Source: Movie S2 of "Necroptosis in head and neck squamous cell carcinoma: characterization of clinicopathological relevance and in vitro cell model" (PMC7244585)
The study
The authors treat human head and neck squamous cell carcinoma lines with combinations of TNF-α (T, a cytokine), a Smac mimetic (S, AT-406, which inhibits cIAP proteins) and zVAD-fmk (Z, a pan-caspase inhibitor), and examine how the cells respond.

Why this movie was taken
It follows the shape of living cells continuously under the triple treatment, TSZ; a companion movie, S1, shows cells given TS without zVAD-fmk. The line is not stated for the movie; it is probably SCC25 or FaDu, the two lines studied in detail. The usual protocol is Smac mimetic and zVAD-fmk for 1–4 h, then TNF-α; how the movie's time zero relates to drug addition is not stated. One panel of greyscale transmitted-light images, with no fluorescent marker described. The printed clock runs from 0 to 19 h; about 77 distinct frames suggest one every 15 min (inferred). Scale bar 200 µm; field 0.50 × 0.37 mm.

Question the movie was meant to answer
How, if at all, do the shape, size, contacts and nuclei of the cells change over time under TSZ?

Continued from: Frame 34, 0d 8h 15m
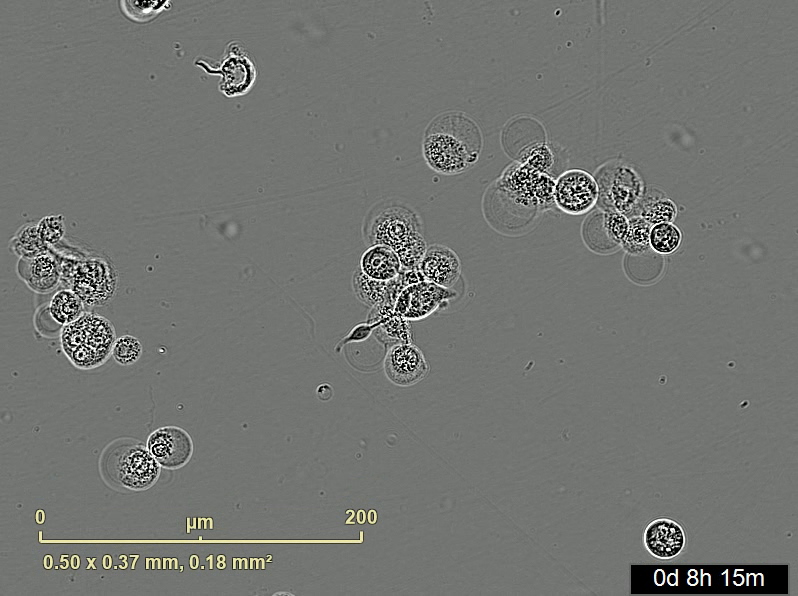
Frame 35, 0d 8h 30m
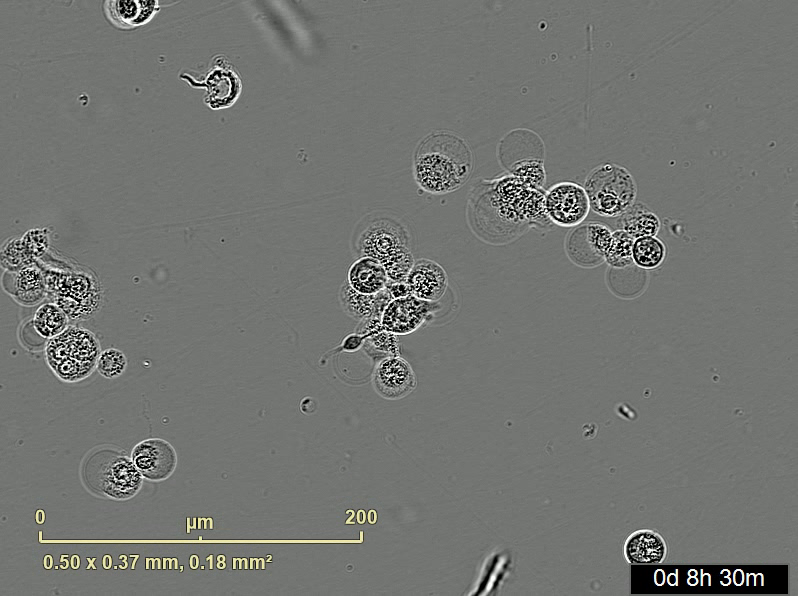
The central spindle is now contracting, the last well-spread cell of its island to do so. Between 8 h 15 min and 8 h 30 min it shortens to a plump ovoid and withdraws most of its pointed end, yet its edge stays sharp. The pale outline around that end barely changes, so it more probably belongs to a neighbouring ghost; this weakens my suggestion that the spindle was failing before rounding. The stalked cytoplasmic strip nearby condenses to a smaller bead on its thread, more like retraction than swelling.

The upper-right survivor holds its size and bright edge, showing neither lysis nor division yet. The swollen cell beside it, pale with sparse granules since 5 h 30 min and distorted while the survivor pressed on it, springs back to a clearly bounded sphere of about its former width, with a ring, perhaps the nucleus, at one side. Its membrane therefore still behaves as a closed, deformable sac three hours after swelling. The granular neighbour keeps its balloon and a retraction spike. The detached cell no longer moves away. No balloon visibly collapses, and no cell fragments.

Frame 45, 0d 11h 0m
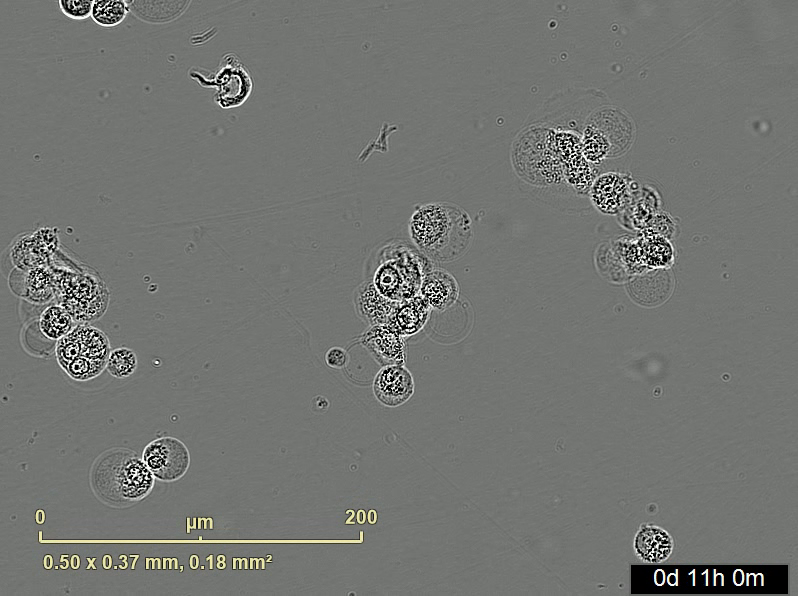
The last holdouts are now losing membrane integrity, which completes the contraction-then-lysis sequence for nearly every cell in view. The upper-right survivor is still bright-edged at 9 h, dulls abruptly by 9 h 15 min and is a granular, low-contrast sphere by 9 h 45 min; it never divided, so mitotic rounding now looks unlikely. The isolated lower-right cell dulls by 9 h 30 min, the central ovoid by 11 h, and the once pear-shaped upper-right cell, a sphere for five hours, between 10 h 45 min and 11 h. None of these four inflates a large balloon by 11 h, so permeabilisation, probably through MLKL, need not produce one. The nucleated upper-left central sphere loses its sharp edge between 10 h and 10 h 45 min, as its outline widens over a neighbouring ghost.

Older ghosts are also changing. The swollen cell beside the survivor loses its smooth outline by 9 h 15 min and looks crumpled, suggesting collapse, although it may partly have left focus. Granules appear in previously clear balloons, probably spilling from their cores, and a ragged, thin membrane outline appears by 10 h 15 min. The detached ghost drifts against the central island.

The cytoplasmic fragment's thread is gone by 10 h 30 min, leaving a small bead. Two spheres at the top edge remain bright-edged.

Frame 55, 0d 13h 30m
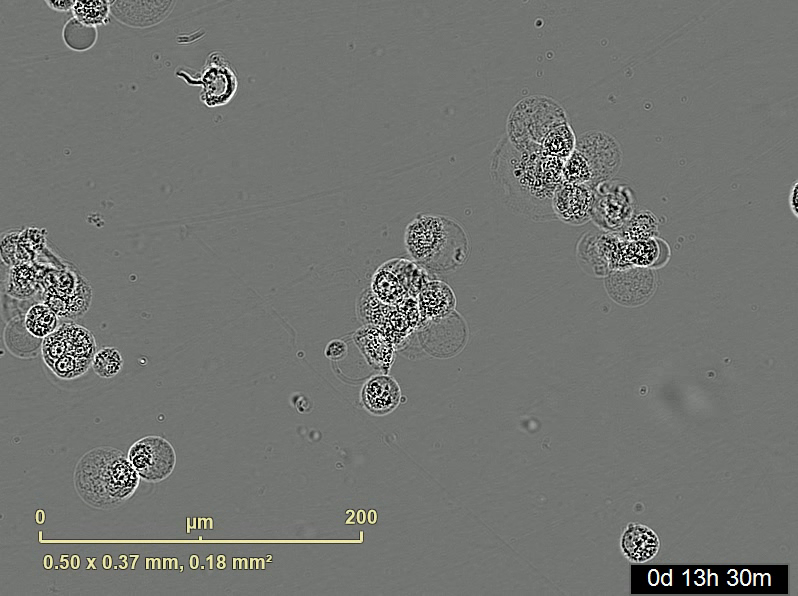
Lysis now reaches one of the two late survivors at the top edge, while the cells that swelled earlier remain as slowly degrading ghosts. Between 11 h 15 min and 11 h 30 min this bright-edged sphere puts out a small, smooth bleb, which reaches about 20 µm across by 13 h 30 min and stays free of granules. Water is probably entering through MLKL-damaged membrane and lifting it off the cortex while the organelles stay behind. The once pear-shaped cell in the lower part of the upper-right group, dull since 11 h, follows the same course: a clear, sharp-edged bleb appears at 11 h 30 min and enlarges. Blebbing can thus lag loss of edge contrast by half an hour, so some membrane must still reseal or hold pressure after lysis begins.

Elsewhere, contents are redistributing. The clear central balloon becomes finely granular, and coarse granules spread into the thin outline of the upper-right cluster, probably leaked organelles and coagulated protein. The ghost I called crumpled still has a rounded but blurred outline, so lying out of focus explains it better than collapse. No cell re-spreads, and none breaks into apoptotic fragments.

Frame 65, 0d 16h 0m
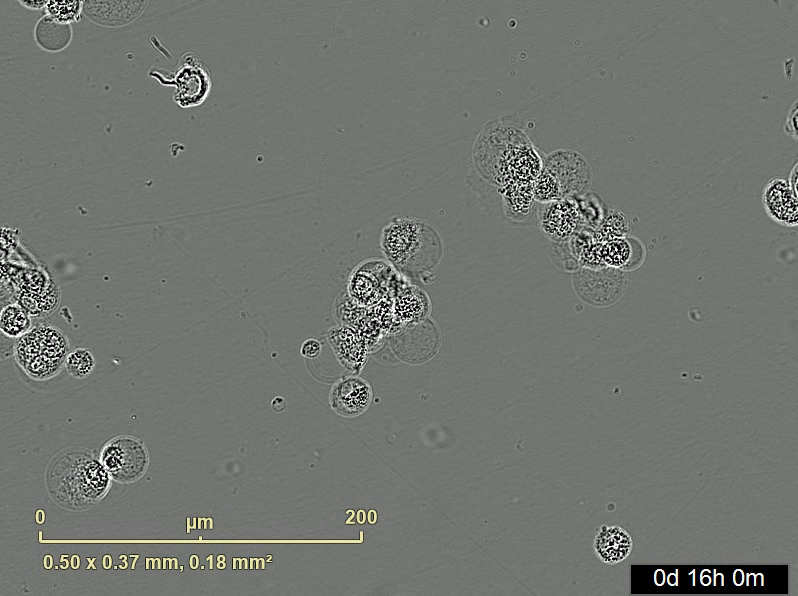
The remaining changes here are passive: swollen corpses are losing compartments and rearranging detached membrane, and no visible cell re-spreads, divides or breaks into apoptotic fragments. In the upper-right group, the broad thin envelope around the granular cores shrinks after 13 h 45 min, then alternates between a ragged rim, a narrow wrap and a folded sheet standing up beside the balloon at 15 h 30 min. The cores draw into a compact column while the neighbouring balloon swings from above them to beside them. Probably, limp membrane folds, and the sticky remnants shift with fluid flow rather than by motility. A pale ghost lower in that group also shrinks and fades.

Most other balloons persist, including the late top-edge bleb, which widens only slightly and is still nearly clear. Permeabilised membrane can therefore hold its shape for hours, or reseals in places. In the lowest central cell, granules gather inside a wider clear rim, probably as cytoplasm coagulates within lifted membrane. The large left-island ghost has kept two round, dark-centred rings, probably nuclei, since it swelled; they fade between 14 h and 16 h without first shrinking, suggesting slow nuclear breakdown rather than condensation, although focus could contribute.

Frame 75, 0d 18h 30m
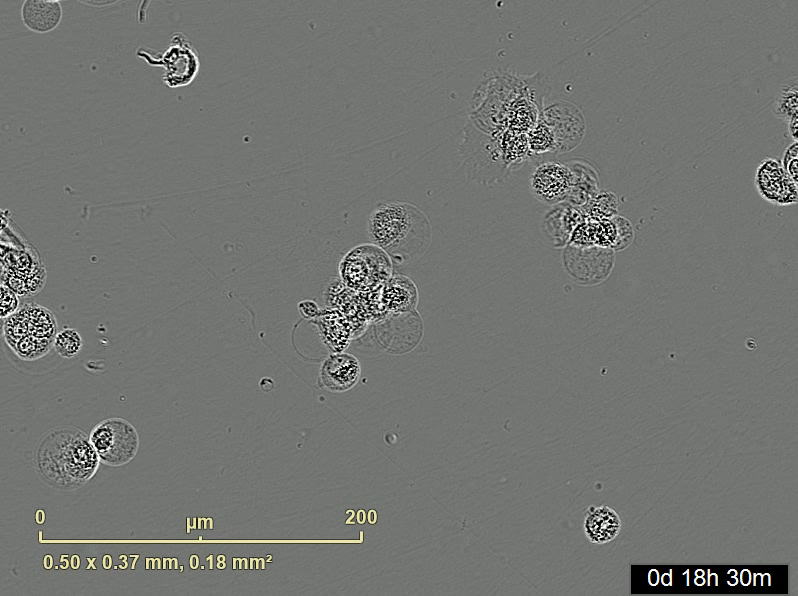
The corpses are now mostly stable, and what still moves is loose membrane rather than living cytoskeleton. In the upper-right group, a thin sheet around the granular cores repeatedly folds and reopens: a taut fold crosses the balloon at 16 h 30 min, relaxes by 16 h 45 min and returns at 18 h. By 18 h 30 min a broad, ragged envelope lies across the smooth balloon and blurs its edge, probably limp membrane flattened by medium movement. Its spread margin is not a reviving lamella, since its shape flips between frames without directed advance.

The clear bleb on the lower part of that group becomes granular, and so does the late top-edge bleb, which had stayed almost clear until 16 h. Both gain their granules hours after inflating, consistent with contents leaking slowly into them from the cell body. Other central and left-hand balloons remain bounded, and the small cytoplasmic bead shifts against its neighbours, probably passively. No visible cell re-spreads or fragments, so the prolonged swollen-ghost stage still favours necroptosis-like lysis, although RIPK3/MLKL dependence remains untested here.

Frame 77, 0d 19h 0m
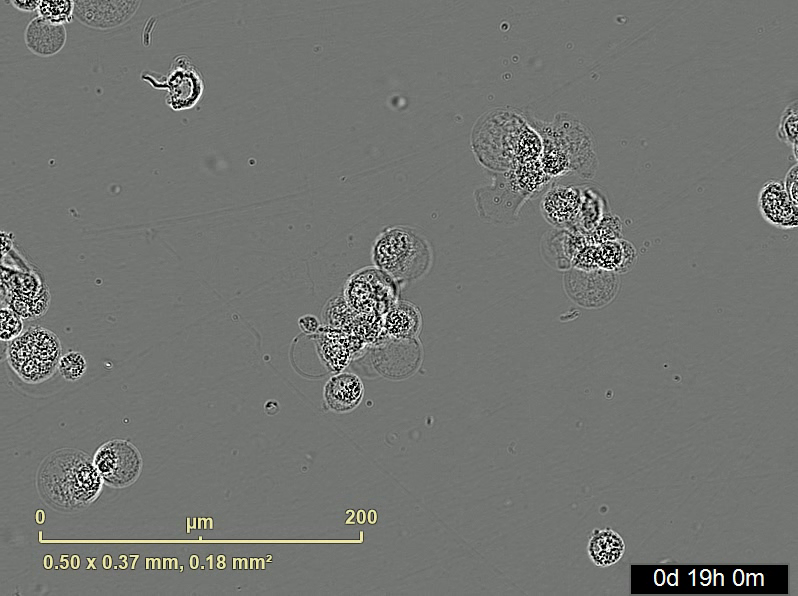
The dead cells are no longer changing by their own activity; only loose membrane on the upper-right group is still clearly altering shape. The smooth balloon on its left side is sharply outlined again by 18 h 45 min, so the ragged envelope had only overlain it. Below the cores, that envelope shrinks to a perforated remnant by 18 h 45 min, then opens into an angular sheet by 19 h. Meanwhile the outline of the balloon on the right becomes ragged, either because it tears or because the same sheet now folds over it. Such abrupt reversals fit limp membrane moved by medium better than a crawling lamella.

Most other balloons stay bounded, and no visible cell re-spreads, divides or fragments. Over 19 h, most cells have contracted, then swollen or lost edge contrast, and persisted as granular ghosts. This favours necroptosis-like lysis over classical apoptosis, but shape alone cannot show that RIPK1, RIPK3 and MLKL drove it; that needs inhibitors, knockdown or phospho-MLKL staining.

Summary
These carcinoma cells normally live as joined, spread islands, held by adhesions and actomyosin tension. In known TNF signalling, cIAP loss with caspase inhibition can divert RIPK1 to RIPK3 and MLKL, which permeabilises the plasma membrane. For the first 2.5 h the islands stayed alive, remodelling reversibly. From about 3–3.5 h many cells pulled in their lamellae, lost neighbours and rounded, although at least one left-island cell divided by 4 h. An inner central sphere lost its bright edge by 3 h 30 min, clear ballooning began from 4 h 15 min, and most cells had swollen or lost edge contrast by 7 h 15 min. Probably, damaged membranes admitted ions and water, lifting membrane off the cortex while organelles stayed in a granular core. A few cells kept crawling; the upper-right survivor re-spread until 7 h 45 min, then rounded and dulled by 9 h 15 min. Two late cells began blebbing only after 11 h. Thereafter swollen ghosts persisted to 19 h, changing mostly passively.

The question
The movie answers clearly for shape, size and contacts, but only partly for nuclei. Flat, joined cells (0 h) contract and separate into spheres, some already ballooning (4 h 45 min), then many inflate clear blebs or balloons (6 h) that persist as ghosts (11 h, 19 h). The upper paired cell widens from about 22 to 29 µm between 4 h 45 min and 11 h; others dull without obvious enlargement. Most nuclei are soon obscured by granules, but the largest left-island ghost keeps two round rings, probably nuclei, from 5 h 15 min to about 15 h without shrinking, which argues against condensation there. In the companion TS movie, without zVAD-fmk, dying cells instead bleb into small knobbly bodies amid debris, no large clear balloons were seen in the frames compared, and some cells are still spread at 19 h. This contrast favours caspase-independent, necroptosis-like lysis under TSZ. Shape alone cannot prove the pathway, and without untreated cells or known drug timing, TSZ causation is not isolated.

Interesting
Lysis is staggered. Some cells went from bright-edged sphere to swelling within 15 min, while others waited up to five hours, and two touching cells failed over an hour apart. This could reflect differing RIPK3 or MLKL levels, or membrane repair; in head and neck lines RIPK3 level sets sensitivity to Smac mimetic plus zVAD-fmk (PMC7714407). I am sure of the spread, not its cause. Lineage tracking with a RIPK3 reporter and a permeability dye would test it.

Contraction usually precedes swelling and is sometimes reversible. It could be an active death step, adhesion failure or general stress. I am confident of the order, but not the mechanism. Blebbistatin or a ROCK inhibitor, compared with a RIPK1 inhibitor or MLKL loss, would separate these.

Balloons are one-sided, start nearly organelle-free and can last over ten hours, gaining granules late: the top-edge bleb inflated from 11 h 30 min but filled only after 16 h. The membrane may leak small solutes yet retain large contents, or reseal. I am confident of the persistence and of the late granule entry in that bleb, less so elsewhere given focus limits. Sized fluorescent dextrans, organelle markers and ESCRT-III depletion would test this.

